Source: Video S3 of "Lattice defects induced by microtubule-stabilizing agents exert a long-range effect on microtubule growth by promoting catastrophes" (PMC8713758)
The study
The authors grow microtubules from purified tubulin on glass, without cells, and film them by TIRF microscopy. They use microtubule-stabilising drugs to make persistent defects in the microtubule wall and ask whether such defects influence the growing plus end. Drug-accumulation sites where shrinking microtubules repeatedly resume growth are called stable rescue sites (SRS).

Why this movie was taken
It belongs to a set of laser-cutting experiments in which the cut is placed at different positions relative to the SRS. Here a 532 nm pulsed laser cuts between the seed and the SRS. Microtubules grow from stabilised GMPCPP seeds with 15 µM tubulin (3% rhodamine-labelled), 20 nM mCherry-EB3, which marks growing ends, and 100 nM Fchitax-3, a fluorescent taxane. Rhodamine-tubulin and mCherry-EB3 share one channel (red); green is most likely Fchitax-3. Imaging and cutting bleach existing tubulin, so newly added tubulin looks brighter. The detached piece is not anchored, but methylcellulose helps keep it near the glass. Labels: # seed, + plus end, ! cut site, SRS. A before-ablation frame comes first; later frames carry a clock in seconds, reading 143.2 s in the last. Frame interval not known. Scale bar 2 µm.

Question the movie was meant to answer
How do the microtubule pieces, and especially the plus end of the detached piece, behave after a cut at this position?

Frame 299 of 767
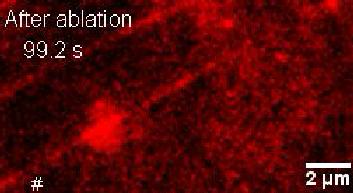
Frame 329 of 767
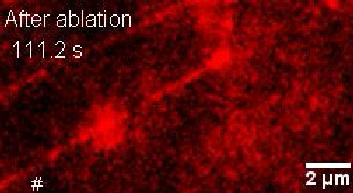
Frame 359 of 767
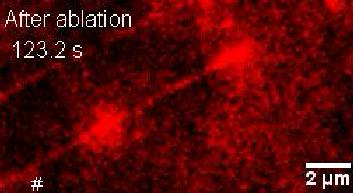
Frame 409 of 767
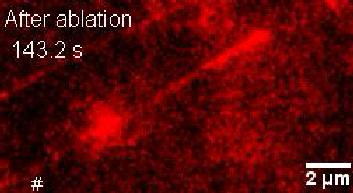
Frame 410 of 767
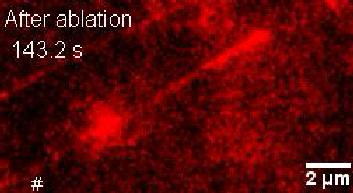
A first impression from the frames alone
A broad, flared tip signal condenses into a narrow straight rod during sustained rescue. Seen: from about 111 to 125 s the regrowing end is a wide, wedge-shaped haze, then between about 125 and 134 s it becomes a narrow rod while still lengthening; a similar haze at 87 s precedes the failed attempt. Established: growing ends can be tapered, curved or sheet-like, and drug-induced defects can involve incomplete tubes. Inference: regrowth from a damaged or drug-stabilised wall might start as splayed or incomplete protofilament material that later closes into a normal tube, and closure might mark the change from hesitant to processive growth. A loose tip moving through the evanescent field or a passing aggregate would look similar.

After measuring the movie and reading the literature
Hazy regrowing microtubule end sharpens into a rod
In one filmed microtubule piece, the end regrowing from a drug-stabilised spot first looks two to four times too wide and then sharpens, starting nearest the old wall, but the film cannot tell a loose or out-of-focus end from an open wall that closes.

After the cut, the detached piece grows, undergoes catastrophe at about 66 s and shrinks back to the stable rescue site (SRS). It shifts sideways by about 0.7 um at 76 s, then regrows twice from the same point: a short attempt lost near 96 s and a lasting one from about 104 s.

The observation holds, for one piece and two regrowths. In the lasting regrowth, new wall 0.6-1.2 um from the SRS was wider than 0.6 um in 13 of 13 frames at 108-118 s and in 0 of 13 after 133 s. Its final width, 0.37-0.40 um, equals that of old wall, and injected synthetic rods were recovered correctly. The neighbouring microtubule and three of five particles did not follow; one particle was out of step and one lay at the image border. Sharpening starts at the SRS and moves outward, and the outermost part stays broad in 11 of 13 late frames. The second half of the file is a replay.

The interpretation, open wall that closes into a tube, is untested: the film cannot resolve protofilaments. Three measurements speak against it or weaken it. The failed regrowth narrowed too (6 of 6 to 2 of 6 broad frames) before shrinking, so narrowing does not mark lasting growth. In Video S2 a free, drug-treated end narrowed behind its tip at 3 of 3 usable positions with no rescue involved, though its width was only 0.6-0.7 um. Signal at the fixed place fell by 32% as the rod appeared.

A mobile, partly defocused, unanchored end that settles remains my first choice, at under even odds. It also has evidence against it: broad frames are brighter rather than dimmer, width peaks in mid-segment rather than at the tip, and the mobile drug-free end in S1 is sharp. Diffuse material beside the SRS is a serious rival, since clouds form at the cut sites, but this haze leaves and returns with the new wall.

The source paper shows this movie in Fig. 5B and reports the rescues, not the width. Fig. 5E already draws a flared end followed by tube closure. Curled, incomplete ends that recover are known with CLASP2 (PMC6035287), and split ends that anneal with kinesin-5 (PMC4600729). What is left is a single unresolved example. Interference imaging of the wall, or the original 10 frames/s data, would decide.

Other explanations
1. Diffuse extra red material beside the SRS (tubulin/EB3 aggregate or second short filament), about 25%. For: broad frames carry more signal and signal falls 32% when the rod appears; lower flank stays 0.4-0.9 um from the SRS at 128-134 s, after the tip has passed 2 um; a broad immobile cloud sits at the cut site in S3 and S2. Against: haze vanishes on shrinkage at 96-103 s and returns with regrowth, so it is tied to the new wall; EB3 leaving as the tip moves on, and bleaching, could also lower the signal.
2. Splayed, curled or incomplete protofilament material that closes from the SRS outward, about 20%. For: limited to new wall, outward order of narrowing, one hook-like frame (129.6 s), resolved precedents (PMC6035287, PMC4600729). Against: >1 um spread is large; no structural resolution; the failed rescue also narrowed (6/6 to 2/6 broad frames) before it shrank at ~96 s; S2 narrows behind its tip with no rescue; signal at the place is not conserved.
3. Global defocus, drift, static background, saturation or noise, about 5%. Against; two of five particles changed transiently, so a small local contribution is not excluded.
About 5% other.

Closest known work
Nearest opened: PMC6035287 (passages). With CLASP2, incomplete plus ends are often bent or curled, and a rear EB3 comet catches up and restores the tube. Same: in vitro EB3-marked end recovers during growth. Differs: CLASP not taxane, uncut microtubules, curls and two comets resolved.
PMC4600729 (passages): kinesin-5; a bifurcated end whose two branches straighten and anneal. Same: wide end becomes one rod. Differs: motor-labelled, no defect or drug.
PMC8713758 (source, opened): closure model in Fig. 5E.
Abstract openings only: PMC7387542 (flared growing tips, cryo-tomography), PMC12146719 (clustered bent protofilaments). The group's earlier stable-rescue-site paper (source ref. 24) was not found and not read.
Left as new: only a description, in one piece, of a >1 um wide, unresolved haze during regrowth from a taxane-made SRS that sharpens outward.

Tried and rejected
Second half of the file as a repeat: duplicate playback. Static haze: gone at 96-103 s. My earlier statement that signal per length is unchanged used the moving last 20 px; at a fixed place it falls 32%, so 'conserved material' is withdrawn. Growth-speed change at narrowing: not measured, the tip tracker failed in several windows; the kymograph slope looks continuous from ~104 s. Frame-to-frame flank flicker was barely above controls (SD 9.6 against 7.0-8.6) and rose with, not against, core signal (r = 0.48), which also disfavours simple defocus. Widening at 32-48 s (to 1.0 um): overlap with the fixed particle (284,56). S2 position 4.7 um: fits of 0.7-1.9 um lie on a static haze band, not used. First width script for S2/S1 crashed, replaced. No green channel after the cut, so drug at the regrowing end is unmeasured.

